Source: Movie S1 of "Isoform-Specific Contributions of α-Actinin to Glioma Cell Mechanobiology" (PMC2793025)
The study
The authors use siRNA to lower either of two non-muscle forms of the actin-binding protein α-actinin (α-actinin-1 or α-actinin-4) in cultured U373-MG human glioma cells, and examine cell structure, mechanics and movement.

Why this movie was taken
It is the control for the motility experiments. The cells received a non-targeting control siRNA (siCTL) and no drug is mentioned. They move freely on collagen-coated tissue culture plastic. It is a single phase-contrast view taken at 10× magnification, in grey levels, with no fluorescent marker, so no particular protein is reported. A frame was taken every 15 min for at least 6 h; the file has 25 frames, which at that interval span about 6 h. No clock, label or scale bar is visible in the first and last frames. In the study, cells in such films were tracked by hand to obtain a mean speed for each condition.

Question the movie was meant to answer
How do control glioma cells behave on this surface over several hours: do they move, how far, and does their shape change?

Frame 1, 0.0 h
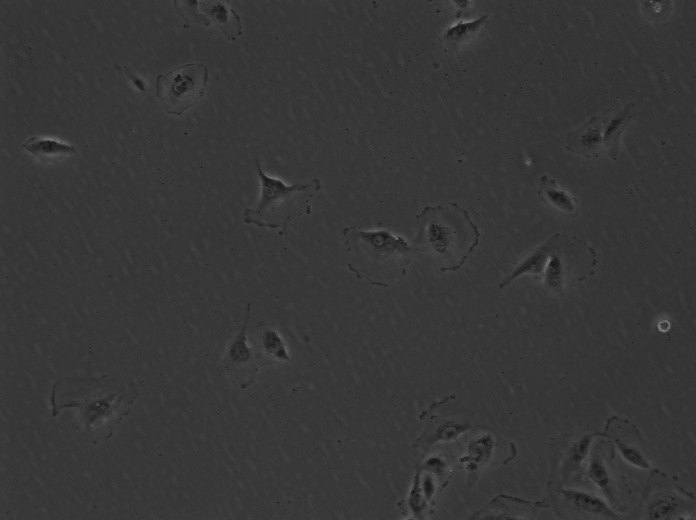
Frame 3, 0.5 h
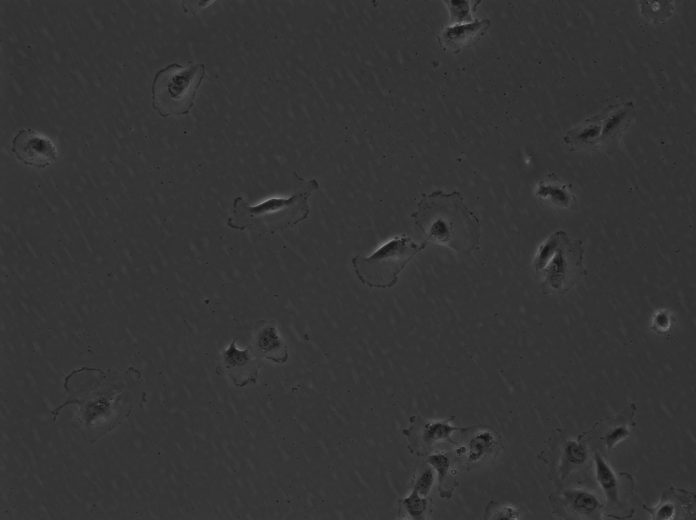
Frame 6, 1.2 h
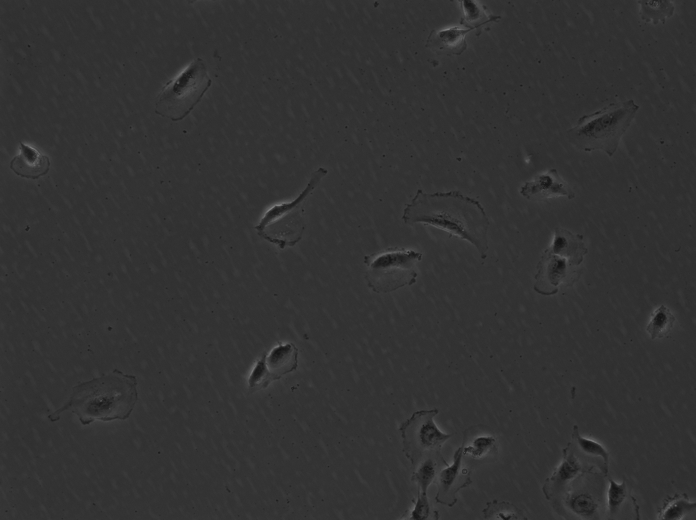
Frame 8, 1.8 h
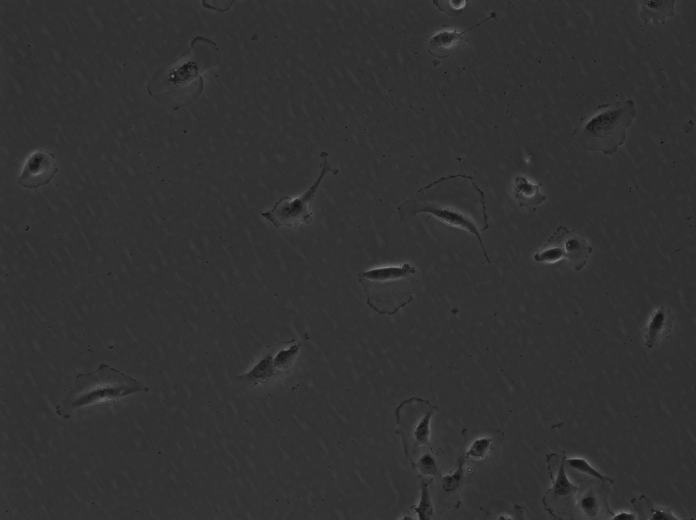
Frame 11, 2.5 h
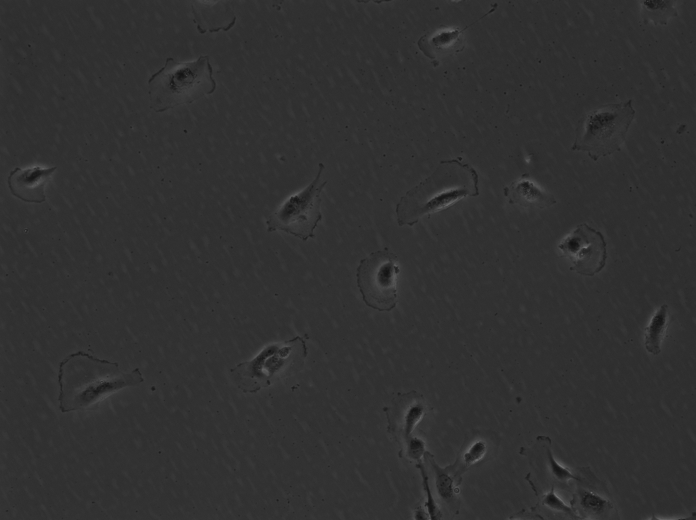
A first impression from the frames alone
A freely moving cell pair turns about one full revolution, always in the same direction. Seen: the tailed cell starts on its partner's left, reaches the top by 0.8 h, the right by about 1.8-2.0 h, the bottom by about 3.2-3.5 h, the lower left by 4.2 h and the left again by 5.2-6.0 h. The line joining the two bodies turns clockwise with no clear reversal, although both fronts are rebuilt repeatedly and a third cell arrives at about 4.5-4.8 h. The turning appears slower after about 3.5 h. The notes describe overlap and separation but miss this rotation. Known: persistent rotation of doublets is described mainly for confined or epithelial cells. Here the glioma cells are unconfined and overlapping. Inference: each cell may crawl along or under the other's flank with opposed polarity, held by a contact, or the cytoskeleton may have a handed bias. Chance turning of one pair is not excluded.

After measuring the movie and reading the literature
Two touching glioma cells circle each other once
In this control film one pair of touching, unconfined brain-tumour cells circled through about nine-tenths of a turn in six hours, always clockwise on screen, while 12 other contact groups followed in six films made no clear full turn; rotating pairs are already described for breast cancer cells.

In the control film, one pair of touching U373-MG glioma cells right of centre turned about each other. This is one pair of 13 contact groups that I followed frame by frame in six films; none of the other 12 made a clear full turn. The tests that would settle the cause, nuclear labels, a junction marker and a second control film, are not available.

What is seen: with both bodies hand-marked in every frame, the joining line turns 329 degrees clockwise on screen (307-352 with 3 px marking error; 334 after re-centring), nine-tenths of a turn rather than a full one. 22 of 24 steps go the same way; after re-centring one step runs back by 8 degrees. Turning slows from about 70 degrees per hour in the first four hours to about 25 in the last two, with two pauses. The first reader's description is otherwise right. An identity swap is unlikely: the kept match moves each body at most 18 px per frame, a swap always needs more, and the two bodies keep distinct looks in both suspected windows. Stage drift is excluded by the fixed substrate texture.

Chance is the serious rival. Random pairs of single-cell tracks, speed-matched and held at the same separation, turn this far in 0.025-0.39% of trials, or 0.3-5% after picking the best of 13 groups. That rests on six coarse tracks.

What is untested is the cause. Contact-held circling fits best, but in the laboratory frame the cells usually move the same way (9 of 12 half-hour steps) because the pair also travels; opposed crawling is only relative to the partner, and adhesion is not seen. Handedness is not supported: a pair in S3 turned about 173 degrees the other way, although those cells lack alpha-actinin-4, and the second control pair changed by only about -33 degrees.

The source paper reports only mean speeds; both figures of the motility experiment were opened and show nothing on pairs. The nearest paper, PMC8491951, shows that unconfined MDA-MB-231 doublets rotate almost invariably, mean period 305 minutes with wide spread, explained by self-propulsion plus adhesion. This pair's pace, about 394 minutes per turn, lies inside that range. The first reader's premise that pair rotation is mainly confined or epithelial therefore needs correcting.

So a real event, absent from its source and seen once: at most a new cell type for a known behaviour. Labelled nuclei and many control pairs, with and without N-cadherin, would tell whether it is more than a lucky pair.

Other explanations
1. Chance turning of two persistent walkers that stay close (about 0.3). For: one pair picked afterwards from 13; other scored pairs turn little (second S1 pair -33 degrees; S3 pair at x150,y280 within about 20; S4 pair at x600,y312 -4 net, at most +43 and -23). Against: null P 0.00025-0.0039, or 0.003-0.05 after selection, on 6 coarse tracks.
2. Handed cytoskeleton (about 0.03). For: constant direction in one pair. Against: an S3 pair turned about 173 degrees counter-clockwise, though its cells lack alpha-actinin-4; the other control pair did not turn. One pair cannot test handedness.
3. Identity swap (about 0.02): continuity and texture argue against.
4. Stage drift, field rotation or splice (<0.01): substrate texture and debris keep their place, neighbours do not turn, frame differences are smooth.
5. Overlap or under-crawling as the route: cannot be decided at 10x phase contrast.

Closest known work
PMC8491951 (opened; PLoS Comput Biol 2021), the nearest. Same: two unconfined cancer cells on a flat culture surface staying in contact and circling; 57 doublets, mean period 305 +/- 371 min (here about 394); intermittent reverse-turns; self-propulsion plus adhesion. Different: breast MDA-MB-231; rotation almost invariable there but 1 of 13 groups here; little drift there, 82 px net drift here. It cites E-cadherin-dependent doublet rotation in human mammary epithelial cells. What is left as new: one glioma pair.
PMC12387757 (opened): handed clockwise nuclear rotation inside single Caco-2 cells; not two-cell motion.
PMC9943890 (abstract opening only): rotation of freely expanding T84 colonies.
PMC5161303 (abstract opening only): model of two-cell collisions on lanes.
PMC10937189 (abstract opening only): N-cadherin in paediatric glioma migration.
No glioma pair rotation turned up in 10 title/abstract searches, which is weak evidence of absence.

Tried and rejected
Automatic blob linking in S1-S5: jumped to lamella edges and split nuclei, so its large angles (e.g. 325 degrees in S3) are not used. It gave 208 degrees for the focal pair over f1-f14, but one track ended on a lamella edge. Seeded follower: merged the focal cells and let single-cell tracks jump; the null built on it (P 0.0024) was dropped. Sign flips of 15-min steps (p = 5e-6) rejected because steps are correlated; 1-h blocks give p = 0.03, the minimum for six blocks. Groups followed as strips: S1 2, S2 1, S3 3, S4 4, S5 1, S6 2. Only the focal pair was marked in every frame; four others were scored at selected frames. The rest were judged by eye: S4 pair x195,y400 and the groups of three overlap too much to score, and S5 goes out of focus near f3-f6. Two S4 trios could only be called partial turns at most.

